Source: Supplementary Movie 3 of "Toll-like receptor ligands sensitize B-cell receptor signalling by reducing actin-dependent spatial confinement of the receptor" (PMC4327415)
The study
The authors use single-particle tracking in mouse splenic B cells to test whether ligands of Toll-like receptors affect how B-cell receptors (BCRs) move in the plasma membrane, and what part the actin cytoskeleton plays.

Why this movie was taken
It is the CpG DNA (TLR9 ligand) condition in a set that also includes BAFF alone and BAFF + LPS. Cells were cultured overnight with 5 ng/ml BAFF + 0.5 µg/ml CpG DNA, then attached to coverslips coated with non-stimulatory anti-MHCII. Surface IgM-containing BCRs were sparsely labelled with biotinylated anti-IgM Fab and streptavidin Quantum dots, which can blink. The ventral side was imaged by epifluorescence at 33 frames/s for about 10 s. Left: greyscale spots. Right: apparently the same field with tracking overlaid. In the paper's figures cyan marks tracks classified as free and red marks confined; here the overlay is cyan and dark blue, so dark blue probably means confined (not stated). No clock or scale bar is visible in the frames supplied.

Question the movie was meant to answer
How do individual BCRs move on B cells cultured with CpG DNA, and is their motion free or confined?

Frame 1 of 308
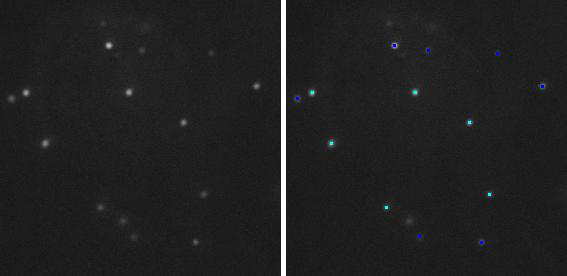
Resting B cells carry IgM receptors whose lateral movement is limited by the cortical actin network just under the plasma membrane. In other B-cell work, actin and its membrane linkers act as fences that trap BCRs; weakening cortical actin speeds IgM diffusion and raises signalling without added antigen (PMC6333714, PMC8675194). TLR9 senses CpG DNA in endosomes, so any effect on surface BCRs would have to be relayed through the cytoplasm, plausibly by signals that remodel cortical actin. These cells had overnight CpG with BAFF, a survival factor, and rest on anti-MHCII, which holds them down without engaging the BCR. The experiment therefore probes the receptors' motion without deliberate antigen stimulation.

About 16 separate labelled receptors are visible, with no large bright clusters; because labelling is sparse, most BCRs are unseen and nanoscale clustering cannot be judged. A faint, broad glow suggests a cell body behind the spots, but its margin is too soft to say which spots lie on membrane. Thirteen spots carry track marks, six in the free class and seven in the other, and the two are intermingled. The second class dominates the BAFF-alone sibling movie, which is captioned as mostly confined, so it very probably means confined. These classes presumably come from whole trajectories, since one frame shows no motion. The dim or blurred, unmarked spots could be receptors away from the focal plane or quantum dots in a weakly emitting phase.

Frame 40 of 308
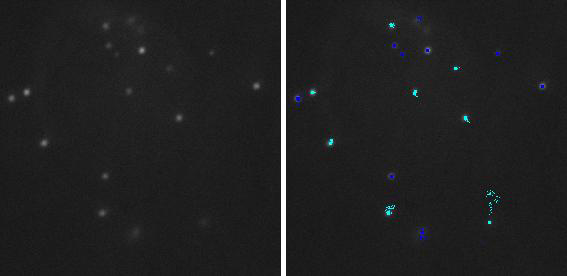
The BCRs separate by mobility within about 1.2 s. Most barely leave their starting points, while one free-class receptor in the lower field first wanders in a small patch and then, over roughly the last half second, moves off steadily by several spot widths. Its neighbours stay put, so stage drift or whole-cell movement cannot explain this. The receptor has probably crossed a stretch of membrane with few actin barriers, although such a short directed run can also arise from chance diffusion.

Another free-class receptor explores a compact patch, and several others drift by only about a spot width, so "free" does not yet mean long-range travel. Most confined-class receptors hold their positions to within a small fraction of a spot width, as expected if cortical actin or membrane linkers hold them, but actin is not imaged here. Two do not fit: one at the far left jitters over about half a spot width, and a dim one in the lower field stretches and spreads its marks over about a spot width, probably because a hazy, unmarked neighbour overlaps it. One newly appearing receptor is already marked confined, which supports whole-trajectory classification.

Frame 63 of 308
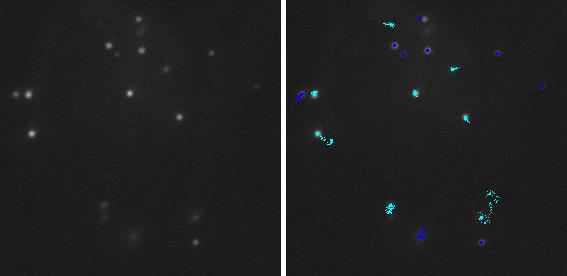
BCRs here alternate between spells of local wandering and short displacements, rather than moving at one steady rate. Over about 0.7 s, a free-class receptor at the left, nearly still before, shifts about a spot width, lingers for roughly a third of a second, then moves on in a similar direction. The earlier long-range traveller does the opposite: its run ends and it circles within a small patch. This pattern would fit hops between actin-bounded compartments, but random diffusion can also produce it. The stalled run weakens the earlier idea of a barrier-poor stretch and gives no sign of sustained transport.

Most confined-class receptors stay in place, one of them through repeated dimming and recovery, which points to blinking. Another fades from view, probably also by blinking; internalization cannot be inferred. The far-left confined-class receptor creeps about half a spot width toward a free-class neighbour, so confinement, as the tracking defines it, does not abolish motion.

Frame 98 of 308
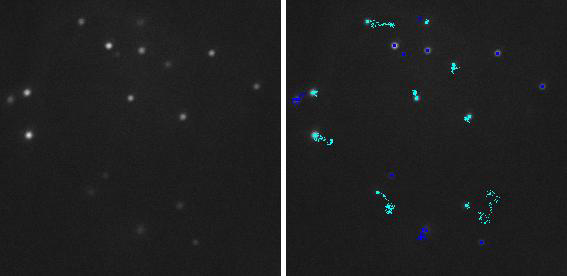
The mobile BCRs keep about the same overall mobility as before, but each moves on its own timetable, which fits membrane that varies locally. The free-class receptor that had explored a compact patch in the lower field leaves it, lingers about 0.4 s just outside, then moves on. One near the top of the field travels about two spot widths in a fairly constant direction. Neither run proves transport, because diffusion can produce both.

The creeping far-left receptor reverses, crosses its first patch and overshoots it by about half a spot width onto new membrane before coming partly back. Although marked confined, it shows no fixed boundary. Another confined-class receptor reappears at the same position after each blink, probably tethered or tightly corralled.

The earlier long-range traveller blinks repeatedly; brief returns trace a path to where a separate track starts, so the two are probably one receptor split by the tracking. A dim receptor also drifts about two spot widths without being marked, so the tracks may undercount mobile BCRs. Without a comparison here, none of this can be attributed to CpG.

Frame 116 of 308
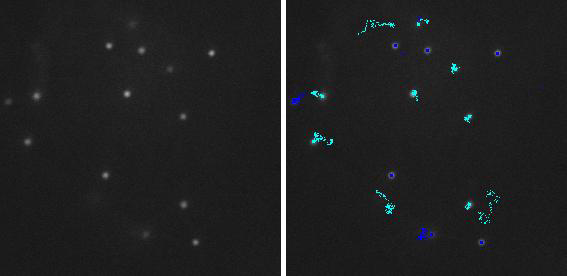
The BCRs keep moving independently over about half a second. The free-class neighbour of the far-left confined receptor, which had stayed in a small patch, moves away from it by roughly one and a half spot widths, mostly within about 0.2 s, then slows. The central free-class receptor instead returns to its earlier patch, as it might between adjoining compartments with a leaky actin boundary, though diffusion also revisits old ground. The receptor near the top turns from its straight course and flickers, further weakening any case for transport.

A dim free-class receptor crosses ground carrying confined-class marks. That membrane is therefore not a barrier to every BCR, unless one receptor has been split into two tracks. In the lower field, the blurred confined-class signal pulls apart into two dim receptors, so the new confined marks about a spot width away are probably a switch from one to the other rather than one receptor's step. Other confined receptors hold position. The far-right one goes dark for single frames and returns in between without moving, so blinking, not escape, explains it.

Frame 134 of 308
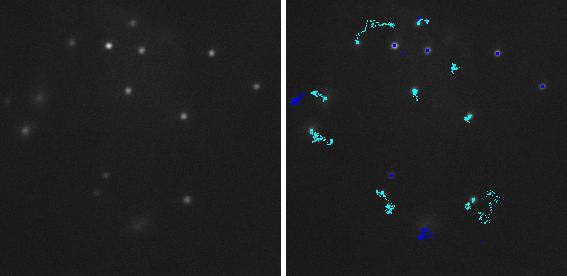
Free BCRs again make brief displacements separated by pauses, while most confined BCRs keep their sites. The left free receptor dwells for about 0.2 s, moves roughly a spot width in the next 0.2 to 0.3 s, then slows and blurs. Above it, the free receptor that had just moved away from its confined neighbour also dims and widens steadily. A dimming spot that widens is probably following membrane that curves out of focus rather than blinking. In the lower field, a compactly moving free receptor dims and recovers, then shifts nearly a spot width within about 0.1 to 0.2 s. The receptor near the top moves a short way further, then lingers. These steps could be hops through temporary gaps in the actin mesh, but ordinary diffusion remains sufficient.

The far-right confined receptor stays at its site between single-frame blinks, and another confined receptor dims and recovers in place, supporting blinking over escape or internalization. In the lower field, the pair of dim receptors behind the confined marks separates again, then blurs.

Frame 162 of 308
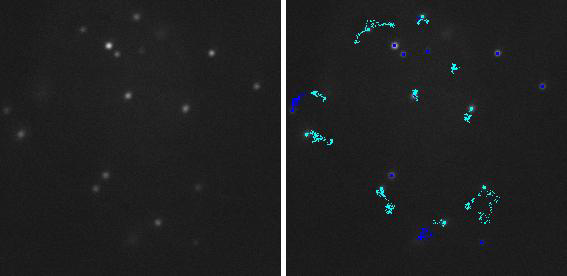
A BCR can double back over ground it has just covered, as undirected diffusion in the membrane allows. The free-class receptor near the top blinks, then retraces part of its own curved path by about two spot widths, further weakening any case for transport. A shared membrane corridor is possible but unproven.

In the lower field, a free receptor goes dark, reappears almost where it vanished, then covers about two spot widths in roughly 0.4 s, to the edge of ground explored by the earlier long-range traveller. The centre-right receptor, after long local wandering, steps about a spot width in roughly 0.15 s, compatible with escape from a leaky actin compartment. A new free track begins beside a confined patch as one of the two dim receptors there sharpens, so a mobile receptor has probably come into focus; nothing shows a trapped one being released. The free receptor that had been blurring near the left edge fades into a faint haze.

Most confined receptors hold position, including one reappearing beside a bright neighbour. The far-left confined-class receptor, however, drifts about a spot width beyond its former patch, so its marks do not outline a fixed zone.

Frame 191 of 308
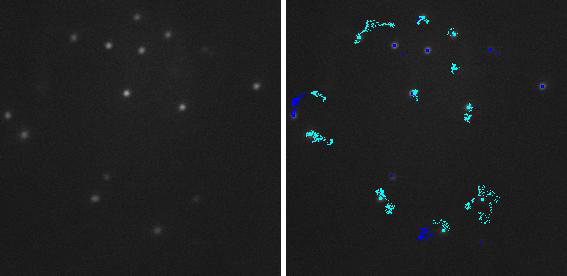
The free BCRs mix return and exploration, as expected of undirected diffusion in unevenly obstructed membrane. The receptor near the top hovers for about 0.6 s, then within roughly 0.3 s moves more than a spot width farther back along its old route. Another, which had left a compact patch in the lower field, turns back toward it. A third moves into the unvisited middle of the long-range traveller's loop, so that gap was probably just unsampled, not closed off by actin. The centre-right receptor lingers in its new patch, consistent with a hop between compartments, though not proof.

A newly tracked free receptor appears near the top from a dim, blurred signal, probably by coming into focus or blinking on. Several confined receptors dim and recover in place, indicating blinking with stable restraint. At the upper right, a second, dim receptor becomes visible about a spot width from a bright confined one. Both can be seen side by side when the bright one dims, so the new confined mark there belongs to the neighbour, and the bright receptor has not moved.

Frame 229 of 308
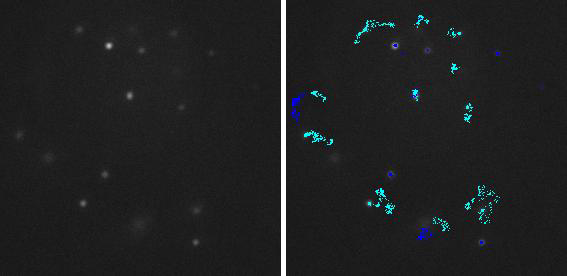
The free BCRs keep making unsynchronised short excursions. In the lower field, the receptor beside a confined patch pauses, then doubles back along its path over about 0.3 s and dims. While it is still visible, a broad haze from a second, out-of-focus receptor appears just ahead of it; soon only the haze remains and the track ends. The free receptor may have blinked off, or followed membrane curving off the coverslip into the same haze; internalization cannot be tested. Tracking thus favours receptors on flat ventral membrane.

The lower-left free receptor shifts, hovers for over half a second, then steps onto new ground, so it did not return to its old patch. The one near the top retraces its route yet again. In contrast, the centre-right receptor has stayed in its new patch throughout, strengthening but not proving a hop between actin-bounded compartments.

Bottom-right and upper-left confined receptors blink back in place. The upper-right one holds its site while its dim neighbour shows again beside it.

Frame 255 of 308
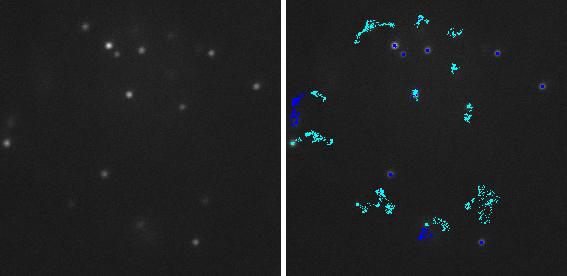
Free BCRs keep extending their range in unsynchronised steps, consistent with diffusion through locally uneven membrane. The left free receptor blinks off or defocuses, reappears blurred beyond its patch, then sharpens and advances about a spot width in a similar direction over half a second. The lower-left one steps outward early, lingers about 0.4 s, then shifts again onto new ground while dimming. The receptor within the former long-range traveller's loop instead moves quickly across sampled territory and slows, while the centre-right receptor still keeps its newer patch. Such differences could reflect local actin fencing, but chance alone could produce them.

The haze in the lower field partly sharpens and at times shows two lobes, so it again holds two receptors; a short free track starts on one of them. Which of them had been tracked before cannot be told.

Three confined receptors in the upper and right field relight in place, consistent with blinking and stable restraint. The far-left confined-class receptor has now worked its way about three spot widths from where it started, as far as many free receptors.

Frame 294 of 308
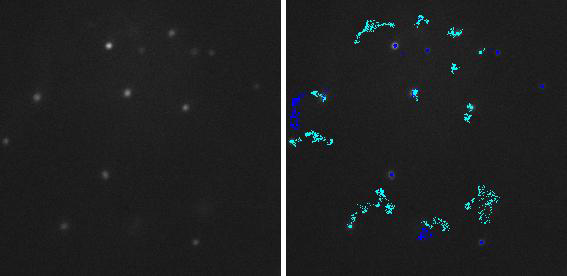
Free BCRs still differ in how far they travel. The lower-left one keeps extending onto new membrane while others rework old ground. It covers over a spot width in the first 0.2 s, slows with a slight backtrack, then advances again, ending two to three spot widths away. Meanwhile the left free receptor and one near the top wander within small patches, and the centre-right one still keeps its newer patch. Local actin fencing could separate these behaviours, but so could chance.

On the left, a diffuse haze sharpens into a bright receptor, so it probably moved into the focal plane on the ventral membrane. It comes back over the ground where a free-class receptor had earlier blurred away, and is probably that receptor. Its new marks are nevertheless confined-class, although it shifts about a spot width. The far-left confined receptor's marks also span more membrane than several free tracks, so class does not simply mean area explored.

The lower-field haze condenses into a soft spot for about half a second, then spreads again, as a receptor hovering near the edge of focus would. Most other confined receptors hold their sites through dimming.

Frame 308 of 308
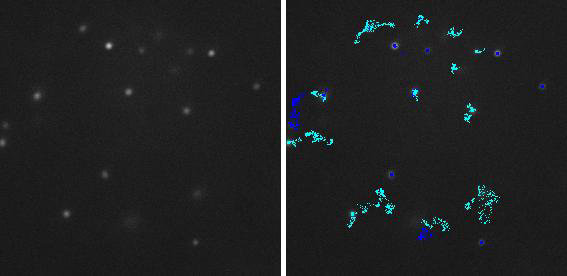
The BCRs end the recording as they began, with mobile and restrained receptors intermingled. The lower-left free receptor, which had kept reaching new membrane, lingers for about a third of a second and then doubles back by more than a spot width, so its outward journey was probably diffusion rather than transport. The one at the upper left relights and drifts back over old ground. The centre-right receptor, which had kept to its newer patch for several seconds, now slips more than half a spot width onto membrane it had not marked before, so that patch was a temporary stop, not a permanent trap. Another near the top blurs while moving one to two spot widths without new marks, another sign that tracking undercounts mobile BCRs leaving focus.

The bottom-right confined receptor goes dark and returns in place, again favouring blinking over escape. The lower-field haze condenses briefly and spreads once more, so its receptor still hovers near the focal plane.

CpG-cultured B cells thus carry both free and confined BCRs, but only comparison with BAFF alone could show a TLR9 effect, and actin's role remains inferred.

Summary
B cells carry BCRs that diffuse in the plasma membrane. In other B-cell work, cortical actin and its linkers restrict this diffusion (PMC6333714, PMC8675194). Here, sparsely labelled IgM receptors on BAFF + CpG-cultured cells showed mobile and nearly motionless behaviour side by side throughout 9.3 s. By 1.2 s one free-class receptor in the lower field had moved several spot widths while its neighbours stayed put; by 1.9 s it was circling locally. Between 1.9 and 4.9 s other free receptors alternated pauses with short runs at unrelated times, and one near the top doubled back, favouring diffusion over transport. The centre-right receptor stepped into a new patch by 4.9 s, stayed for about 4 s, then began to move on. The lower-left receptor kept reaching new membrane until about 8.9 s, then partly doubled back. Six confined-class receptors never moved beyond the measurement jitter, a few hundredths of a spot width, through dimming and recovery, as blinking predicts. Two other confined-class signals, at the far left and in the lower field, moved as much as free ones; the lower one contains two receptors. Some receptors blurred, probably leaving focus, and one on the left probably came back. No large clusters appeared.

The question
Both behaviours are present: CpG-cultured B cells carry free BCRs, which wander unevenly and often revisit membrane, and confined BCRs, most of which barely move. The frames at 2.9, 4.9, 6.9 and 9.3 s (98, 162, 229, 308) show this best, as free tracks spread while most confined marks stay compact. Measured the same way, receptors that clearly move make up about 58% of tracked time here, about 22% in the BAFF-alone movie and about 69% in the BAFF + LPS movie; nearly motionless ones make up about 36%, 51% and 17%. The CpG example therefore looks more like LPS than BAFF alone. This is only one example movie per condition, and blinking splits tracks, so it suggests a CpG effect without proving one. The movie answers partly. There is no scale bar for diffusion coefficients, tracking may miss receptors leaving focus, and quantum-dot labels themselves slow BCRs (PMC5595841). Nothing here reports actin.

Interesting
First, the central receptor carries only free marks early but also confined marks from about 5 s. Its wandering did not shrink: it covered at least as much ground afterwards, so real trapping is unlikely and blinking has more probably split one trajectory into differently classified pieces. A non-blinking probe and a state-switching analysis would test this.

Second, the far-left confined-class receptor travels about three spot widths along a curved path by 9.3 s, with steps as large as those of free receptors. It is most simply misclassified, though its restraining zone might itself move, perhaps with actin flow or a shifting cell edge. I am confident of the displacement and unsure of the cause; imaging F-actin and membrane alongside it would help.

Third, six spots stay fixed throughout, including the bright upper one, and the far-right one lies well away from the moving receptors. They could be firmly anchored receptors, or quantum dots stuck to glass. I cannot separate these; cell-free and no-Fab controls would, and latrunculin should release an actin-held receptor.

